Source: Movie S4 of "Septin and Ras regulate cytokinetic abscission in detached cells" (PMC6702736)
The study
The authors collect human fibroblasts in mitosis by shake-off, keep them attached to fibronectin or detached, and test how adhesion, SV40 large T antigen (LT) and oncogenic HRas affect cell division and what the cells do afterwards.

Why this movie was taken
It follows the non-adherent condition for BJ-LT cells, which are hTERT-immortalized human BJ fibroblasts transfected with LT, without the Ras mutant. The cells sit in ultra-low attachment wells in medium with 1.2% methylcellulose, which is included to limit aggregation. Single panel, transmitted light (phase contrast), no fluorescent marker. The printed clock runs from 0 to about 46 h 35 min over 187 frames, so about 15 min per frame on average. Scale bar 20 µm.

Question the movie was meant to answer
How do the shape and division state of mitotic BJ-LT cells change over about two days without adhesion?

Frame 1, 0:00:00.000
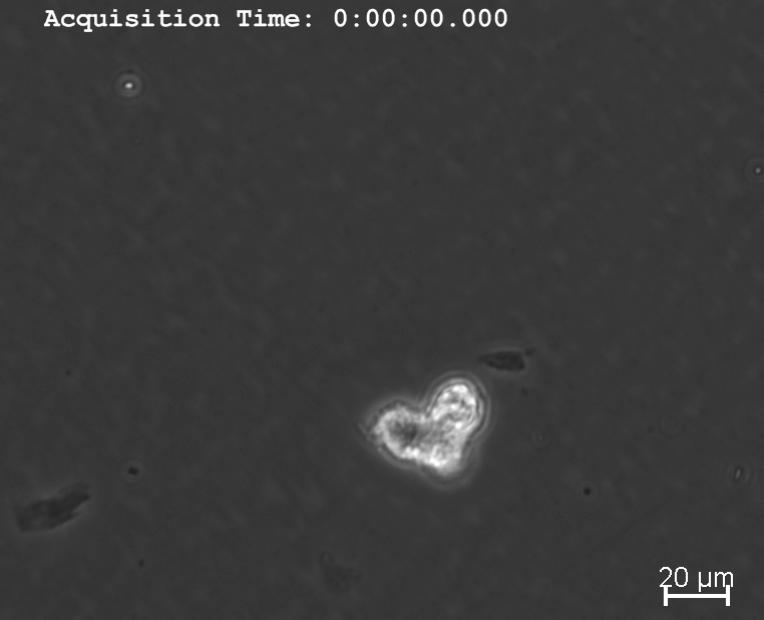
These BJ-LT fibroblasts are dividing, or about to, with nothing to hold on to. On fibronectin, a fibroblast rounds up for mitosis as its actomyosin cortex stiffens, but retraction fibres still tether it to the matrix. After anaphase, RhoA drives an actomyosin ring that pinches the cell in two, the daughters respread and pull apart, and ESCRT-III cuts the remaining bridge. In other work, suspended BJ fibroblasts furrowed and built a midbody but halted before abscission, and the midbody later dissolved (PMC5823655). Large T inactivates p53 and the Rb family, so these cells have weakened brakes on re-entering the cycle. LT-transformed mouse fibroblast-like cells did keep cycling in suspension while still joined, and became multilobed (PMC3741384). The experiment asks what these human cells do.

At the start, the cells form one compact three-lobed group about 35 µm across, with no spread lamella, as expected without a substrate. The lobes are thick and strongly refractile, each about 15–20 µm wide. The sharp notch beside the most distinct lobe could be a cleavage furrow or simply the contact between two cells that stuck together despite the methylcellulose. Chromosomes and a midbody are not resolved, so neither cell number nor mitotic stage can be fixed yet.

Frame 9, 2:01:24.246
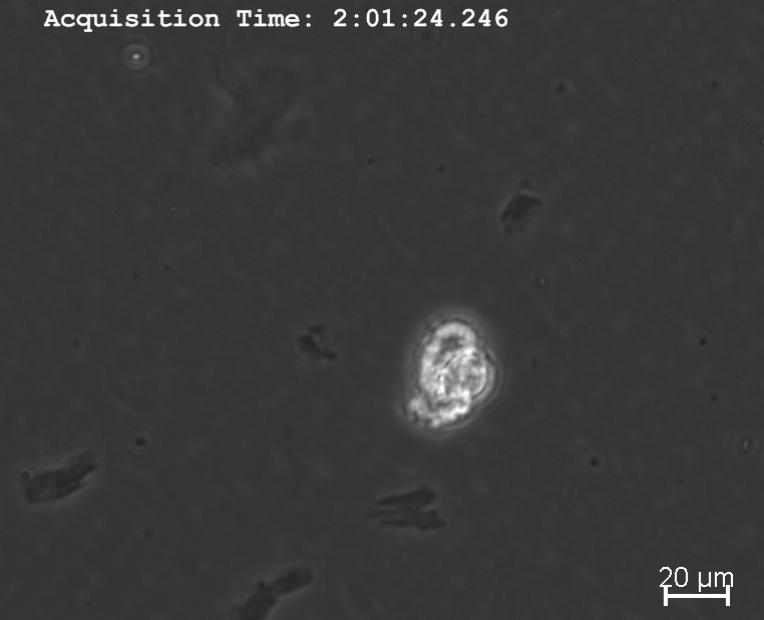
The cells keep deforming themselves without separating: their actomyosin cortex is contractile, but they have no matrix to pull against. Within about 45 minutes the three lobes give way to two rounded bodies end to end, about 30 µm long together, with a sharp boundary between them. They could be daughters of a recent division or two cells stuck together. The third lobe was either drawn in or hidden as the floating group turned, so three lobes need not have meant three cells.

From about 1 h, one end of the pair puts out small blebs, which grow into a ragged protrusion by 2 h. Blebs form where pressure lifts membrane off a weak or torn cortex, and blebbing is common around mitotic exit and in detached cells; early apoptosis is not excluded. Meanwhile the boundary blurs and the bodies overlap. That could be furrow regression, but rolling or rounding against each other would look the same, and nuclei are not resolved.

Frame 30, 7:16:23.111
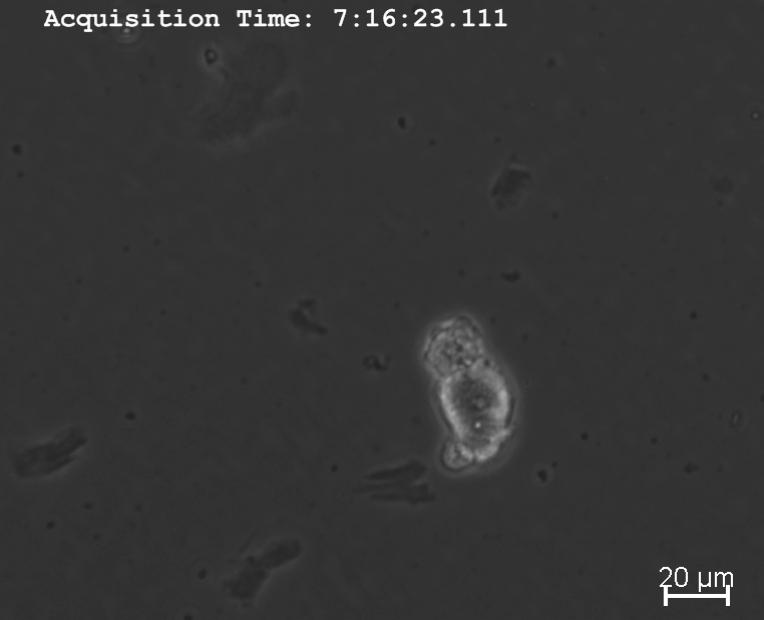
These cells are still contractile but stay joined, and they have become unlike each other. The boundary is clear again by about 3 h and persists, so its blurring at 2 h was probably overlap rather than a furrow regressing there.

The larger partner stretches until the pair is about 50 µm long at 3:45, when a faint transverse band divides its dark interior in two. It bends by 4:30 and is compact by 5:30, but by 6:01 it has extended again, as a two-lobed body about 35 µm long with a shallow waist. It is compact at 6:31 and elongated at 7:16. With no matrix to pull on, this probably reflects microtubules and actin extending the cell and cortical myosin drawing it back, with some turning. The band and waist could be a shallow furrow that relaxed, the contact between two joined daughters, or folding. Nuclei are not visible, so binucleation is a guess.

From about 5:15 the smaller partner loses its bright rim and becomes granular, with a ragged edge. That suggests a weakened cortex and blebbing, perhaps early death, though it has not broken up. The larger cell also bears a bleb at its free end by 7:16, so blebbing alone does not mark dying.

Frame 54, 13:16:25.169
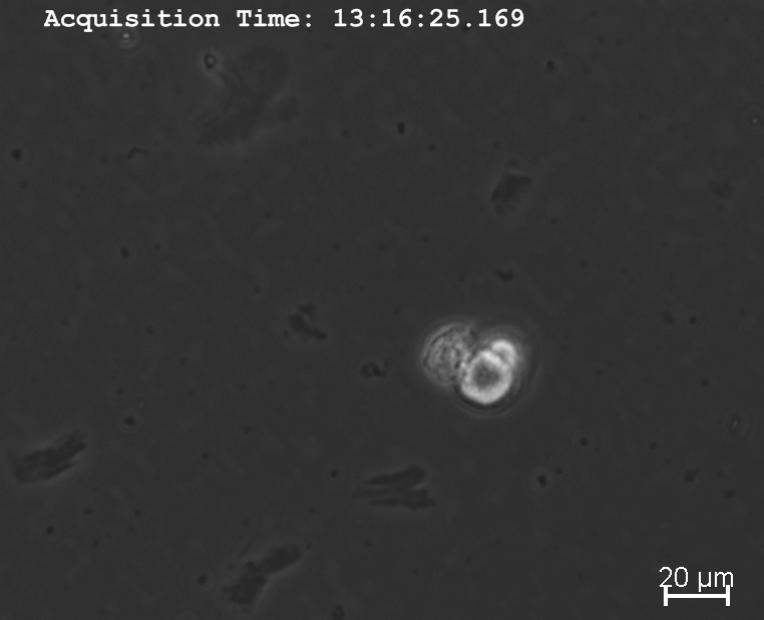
The larger cell stays alive and contractile, holding an elongated form for hours, then briefly pinches and repeatedly compacts; its smaller partner has probably stopped responding. From about 8 to 11 h the larger cell is roughly 35–40 µm long and bends, while a bleb at its free end disappears and re-forms, as expected when actomyosin repairs the cortex beneath a bleb. At 11:46 paired notches and a sharp internal line set off a distal lobe about 12–14 µm across. Fifteen minutes later the line is gone and the cell is compact, with a ragged bleb.

That constriction could be a transient actomyosin band, a late furrow that relaxed, or the border between two joined lobes that then folded together. By 12:31–12:46 the cell is two-lobed and about 33 µm long again, and by 13:16 it appears as a strongly refractile rounded body about 17 µm wide with a small bright lobe. Cortical tension, mitotic rounding, or an elongated cell seen end-on could give this form. Apoptotic shrinkage is also possible.

The smaller partner keeps its granular, dim body and by 8 h has a smooth, low-contrast blister that persists. This strengthens the case for membrane damage and death, though no dye confirms it.

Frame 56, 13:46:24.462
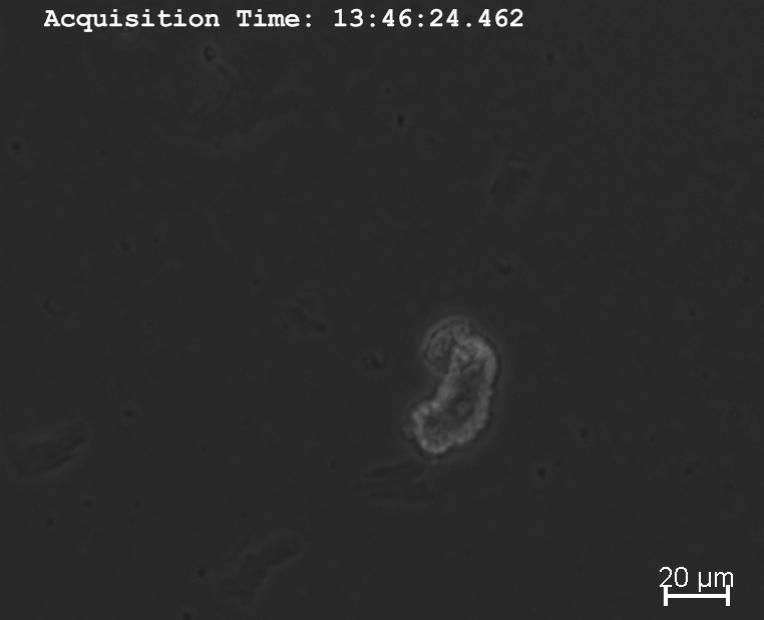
The larger cell's compact form is reversible: within 15 minutes it is a curved body again, and by 13:46 it measures roughly 37 µm by 19 µm. Actomyosin could have pulled the cell into a ball and then relaxed, letting microtubules and actin extend it, but a floating elongated cell seen end-on and then tipping onto its side would look much the same. The speed of the change makes some rotation likely.

Either way, the apoptotic shrinkage I raised earlier now looks unlikely, and re-entry into mitosis has gained no support: the small bright lobe did not become a visible second daughter, and no furrow is evident. By 13:46 the cell's edge is finely scalloped, probably small blebs or ruffles over an active cortex. Its lost brightness is not evidence of damage, because the whole field dims.

The smaller partner stays granular and attached, moving with its neighbour, as expected of a passive, perhaps dead, cell.

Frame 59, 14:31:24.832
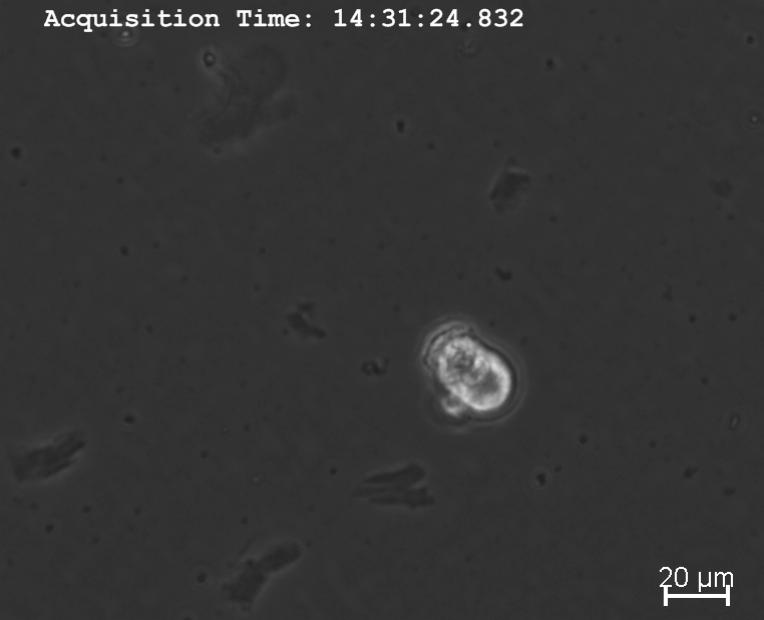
The larger cell contracts again, and this time the steps between are visible. It is still a curved body at 14:01, then curls and broadens while its free end tapers at 14:16, and by 14:31 it is a compact body roughly 30 µm by 17 µm. This gradual drawing-in favours cortical actomyosin shortening the cell over about half an hour, although tilting and curling toward the viewer could add to it. With no adhesions to resist, such contraction would bend and shorten the cell rather than move it.

A small bright lobe, about 7 µm wide, now sits near where the tapered end was. It is probably that end withdrawing, or a bleb pushed out by pressure. At this size it is a poor candidate for a daughter cell. Repeated compaction argues for contractile cycling rather than mitotic rounding, but chromosomes are not resolved.

The smaller partner stays attached, now largely overlapped by its neighbour, so its state cannot be judged. Some of the added brightness is field-wide.

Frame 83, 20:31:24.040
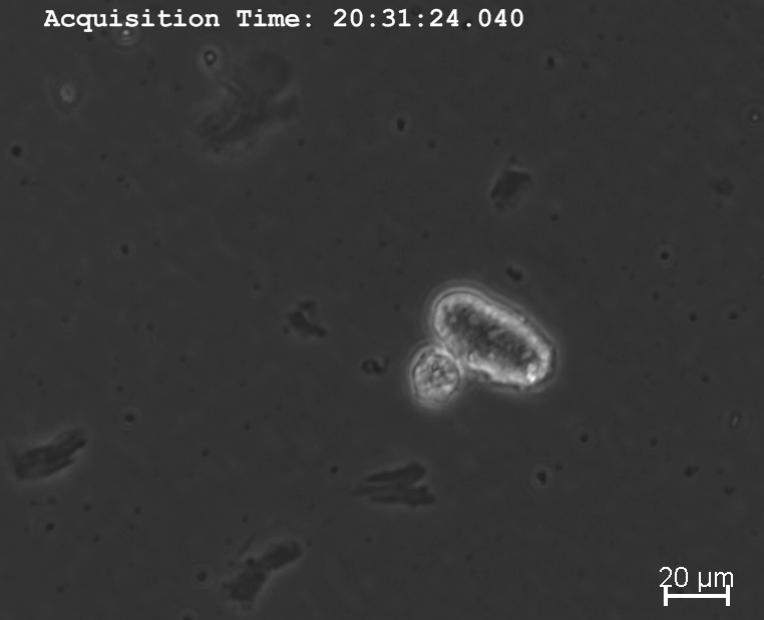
The larger cell keeps switching between contracting and extending, and for more than two hours it carries a large lobe that then vanishes into it. It is compact at 15:31 and a bent, finely scalloped body about 45 µm long at 16:31. By 17:16 its main part has rounded to about 25 µm, and a smooth, dim lobe stands between it and the granular partner. Apart from one view at 17:31 in which it is mostly covered, the lobe stays until 19:31, about 16 µm wide and at times with its own bright rim, while the main body lengthens and rounds beside it. At 19:46 there is no separate lobe, and by 20:31 the cell is a single body of roughly 44 by 21 µm.

The whole group covers nearly the same area at 20:31 as at 19:31, so the lobe was taken back or packed against the main body, not lost. A bleb normally retracts within minutes, so a compartment pinched off by cortical tension, or an incompletely separated daughter that folded back, is more likely. A regressed asymmetric furrow or a hidden separate cell would look similar, and no chromosomes are resolved to decide.

The partner is now clearly outlined, still granular and intact. It has not fragmented, so my earlier suggestion of death remains unproven.

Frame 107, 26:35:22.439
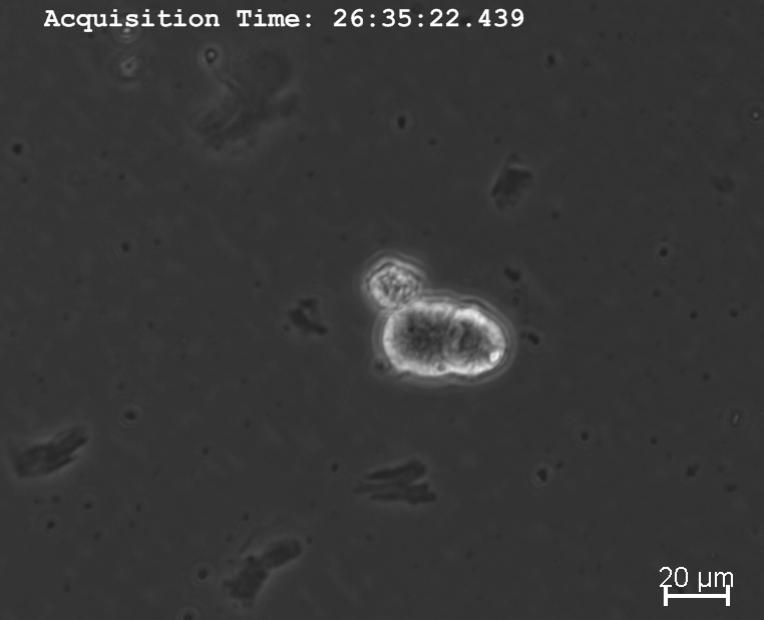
The larger body repeatedly narrows around its middle and relaxes, so cortical tension is again being concentrated in a band, as in its brief earlier waists, and not only shortening the cell. By 22:31 it is a dumbbell about 46 µm long with blebs beside its waist. The waist becomes shallow by 23:31, returns by about 24:35, gives way to a smooth oval at 25:35, and is back at 26:05. This could be a furrow that regressed, but the waist stays broad and only a short-lived compaction, at 20:46, precedes it in this interval. A non-mitotic actomyosin band is at least as likely. In other work, interphase cells held in suspension contracted strongly when their microtubules were removed (PMC2705188), so such contraction needs neither matrix nor mitosis.

At 26:35 a notch and an internal line again set off a smaller distal lobe, in much the same place as before. That recurrence could instead mark a lasting boundary between two joined lobes or closely adhering cells, so calling this body one cell was too firm. LT-transformed mouse cells in suspension do form such lobed bodies, which fold (PMC3741384). Nuclei are not resolved.

The granular partner stays round, attached and unfragmented, so its viability remains open.

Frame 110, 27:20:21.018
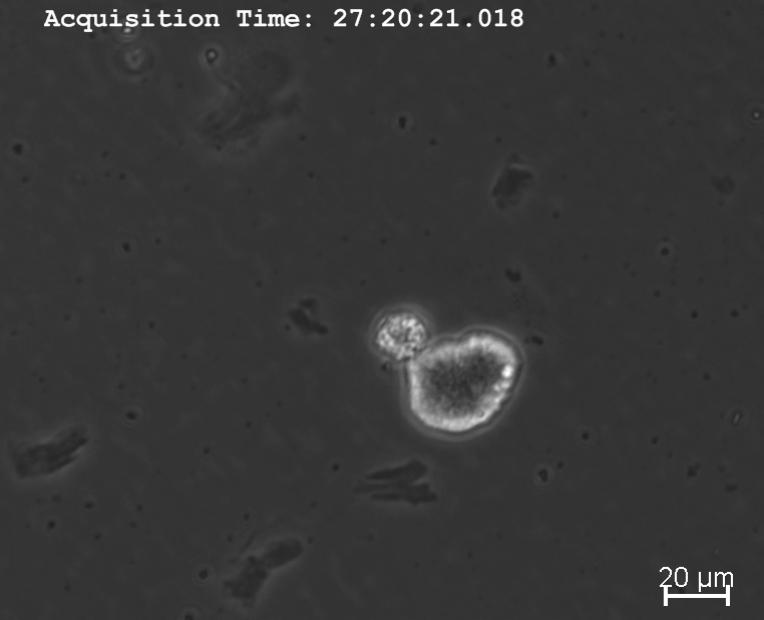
The larger body tightens its waist once more and then lets it go, all within about 45 minutes, which suits a transient cortical actomyosin band better than a cytokinetic ring closing. The notch and internal line are fainter at 26:50. By 27:05 the body is indented on both sides, but its interior looks continuous across the waist. By 27:20 only a shallow dent is left on the side facing the granular partner, and the body has broadened to roughly 35 by 29 µm.

Bright granules, probably vesicles or small surface blebs, stay at the distal end throughout, so a complete reorientation is unlikely, though some tilting could still hide the waist. The lost internal line weakens my suggestion of two adhering cells and favours one continuous cytoplasm, or a fold that opened. Regression of a shallow furrow remains possible; one nucleus or two cannot be told.

The granular partner keeps its size and attachment, with no sign of breaking up.

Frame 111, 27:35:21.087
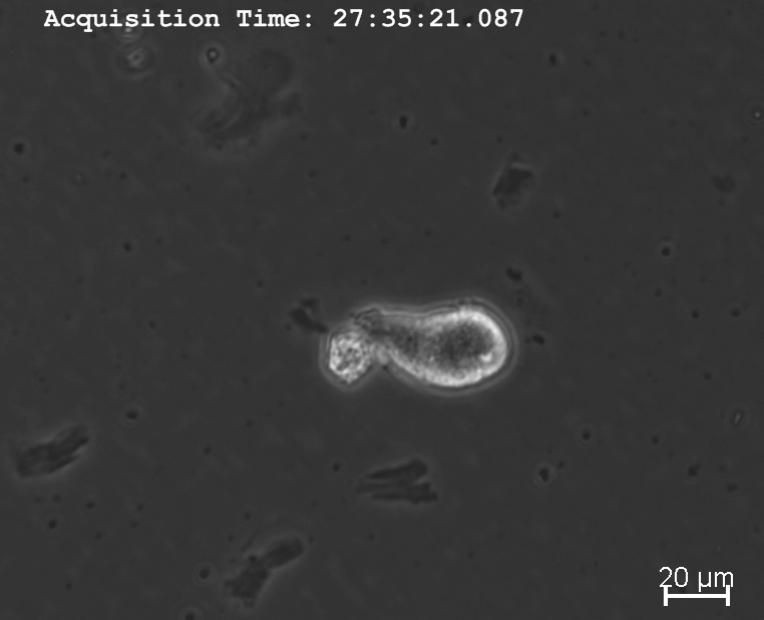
The larger cell now polarizes: within 15 minutes it goes from a broad, compact body to a pear shape about 48 µm long, with a rounded distal end roughly 24 µm wide and a neck narrowing to about 13 µm toward the granular partner. Stronger actomyosin tension at the neck end, with microtubules and actin pushing that end out, would produce this, though some tilting probably adds length, since the bright granules at the distal end now lie inside the outline.

The narrow end finishes in a dim, wrinkled tip against the partner. It is probably thin ruffled membrane or small blebs, perhaps using the partner as a foothold in place of matrix, but debris or membrane from the partner could look similar.

The cytoplasm appears continuous from neck to body, with no sharp furrow, which further favours shifting cortical contraction over division. The partner is displaced about 17 µm and looks slightly more angular, as if pushed or swung round passively; it stays attached and intact.

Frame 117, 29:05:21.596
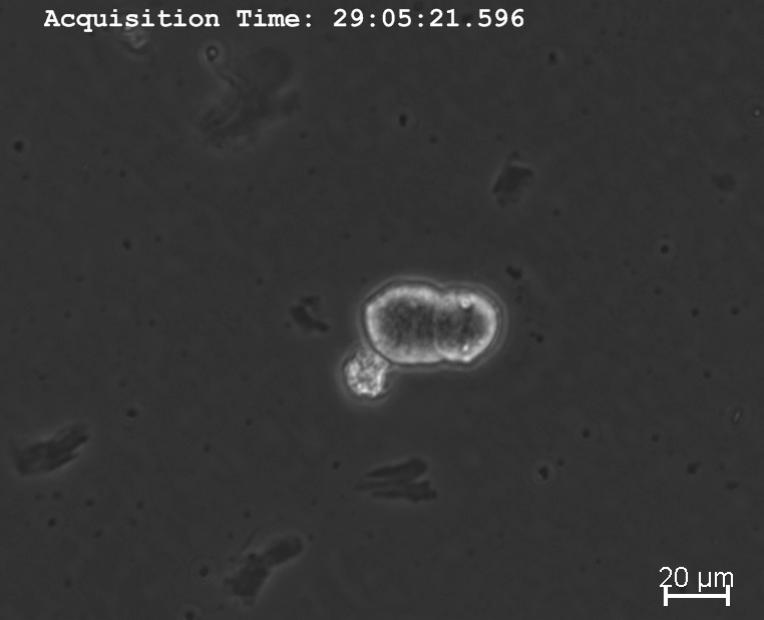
The larger body keeps cycling between contraction and relaxation of its middle, with no progress toward separation. The neck and wrinkled tip withdraw by 27:50, so that polarization was brief. A waist dents both sides at 28:05 and is gone by 28:20, leaving a smooth oval. At 28:50 the end near the partner bulges to one side, probably where pressure pushes cytoplasm against slacker cortex, while the distal part stays narrow. By 29:05 that bulge has settled back, and shallow notches and a curved internal line set off a distal lobe about 18 µm long.

A cytokinetic ring normally narrows progressively, so the repeated release favours shifting cortical actomyosin. Frames 15 minutes apart could miss faster cycles. The internal line's return means I leaned too hard on its loss: it may be a fold or overlapping lobes, but two closely adhering cells, or daughters still joined, remain possible.

The granular partner swings around the larger body's end, still attached and intact, probably carried passively.

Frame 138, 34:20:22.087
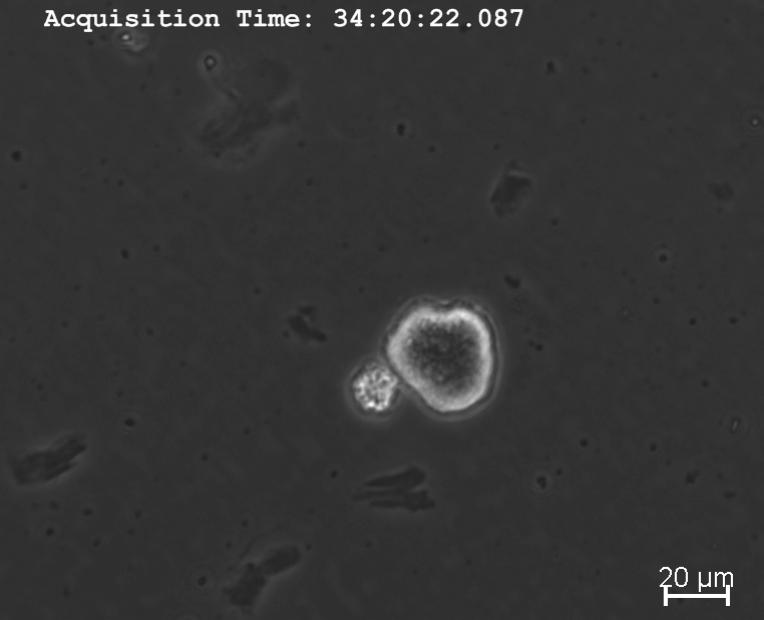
The larger body stops cycling through waists and settles into one broad, rounded mass, so its cortical tension is now spread more evenly. At 30:05 it is still lobed, with a deep notch on one side and a thin membrane veil, probably a bleb, facing the partner. By 30:50 notch, veil and internal line are gone. It stays about 30–35 µm across until 34:20, with only shifting corners and a shallow dent, so its cortex is still active.

Mitotic rounding is possible, but the angular outline and more than three hours without a furrow argue against an ordinary mitosis. The lasting loss of the line favours one cell, perhaps after a furrow regressed; closely packed cells are not excluded.

Its outline is far larger than the roughly 37 by 19 µm at 13:46. LT may be letting it grow without dividing, although flattening or swelling could contribute, and ploidy cannot be read here.

The granular partner remains attached and intact.

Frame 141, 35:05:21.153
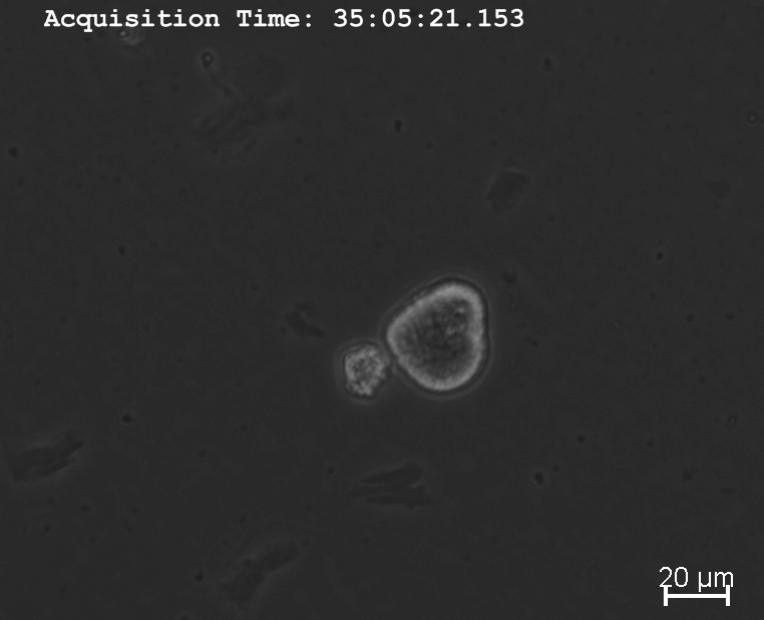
The larger body stays in its broad, rounded state, with cortical tension shifting locally and no lasting waist. At 34:35 two shallow dents and a short curved internal line set off one corner. By 34:50 that corner bulges beside a single notch, and by 35:05 the notch has smoothed out, leaving a rounded triangle of about 32 by 35 µm, essentially the same size as before. Cortical actomyosin probably pinched this region and then relaxed, although tilting of a lobed cell could also change the outline.

Bright granules under the bulge, clearest at 34:50, may be vesicles or small surface folds. They do not identify a nucleus. My "lasting loss" of the internal line was too strong, but this line is short and gone within 15 minutes, which suits a surface fold better than a complete boundary between two cells. Nothing here indicates a mitosis.

The granular partner remains attached and unfragmented, with an angular edge; its dimming is shared by the whole field.

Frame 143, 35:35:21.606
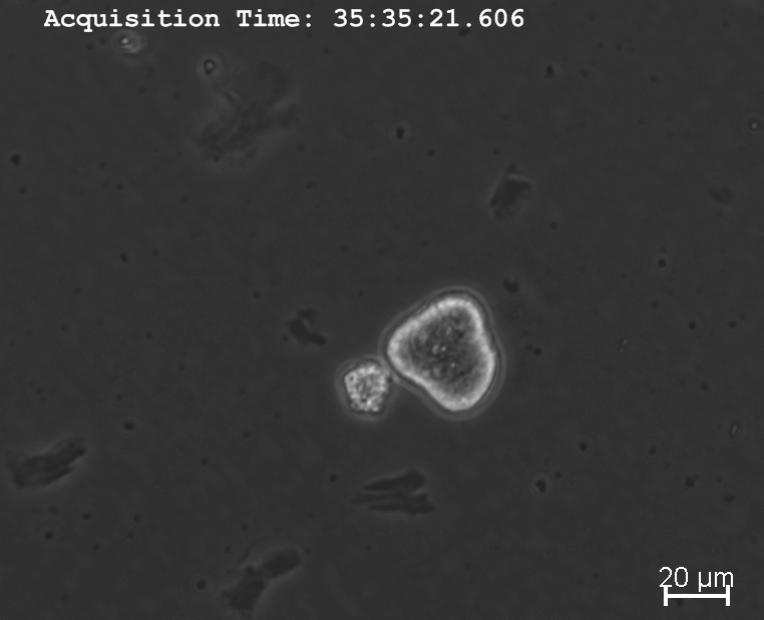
The larger body is pushing one corner outward and drawing in the sides next to it, so its cortical tension is uneven again but still makes no waist. The corner sharpens by 35:20 and is more prominent by 35:35, while the side facing the granular partner goes from rounded to slightly concave and a faint dent appears on the opposite side. The outline is now about 34 by 37 µm. Cytoplasm probably flows toward a slacker patch of cortex as actomyosin tightens beside it; tilting of a lobed cell could contribute, and the slight increase in size does not by itself show growth.

The bright granules now lie near the centre rather than beneath the earlier bulge. They could be vesicles shifted by cytoplasmic flow, or different surface folds coming into focus. No continuous internal line or furrow accompanies the dents, so nothing here supports division.

The granular partner stays attached and intact, with little change in size.

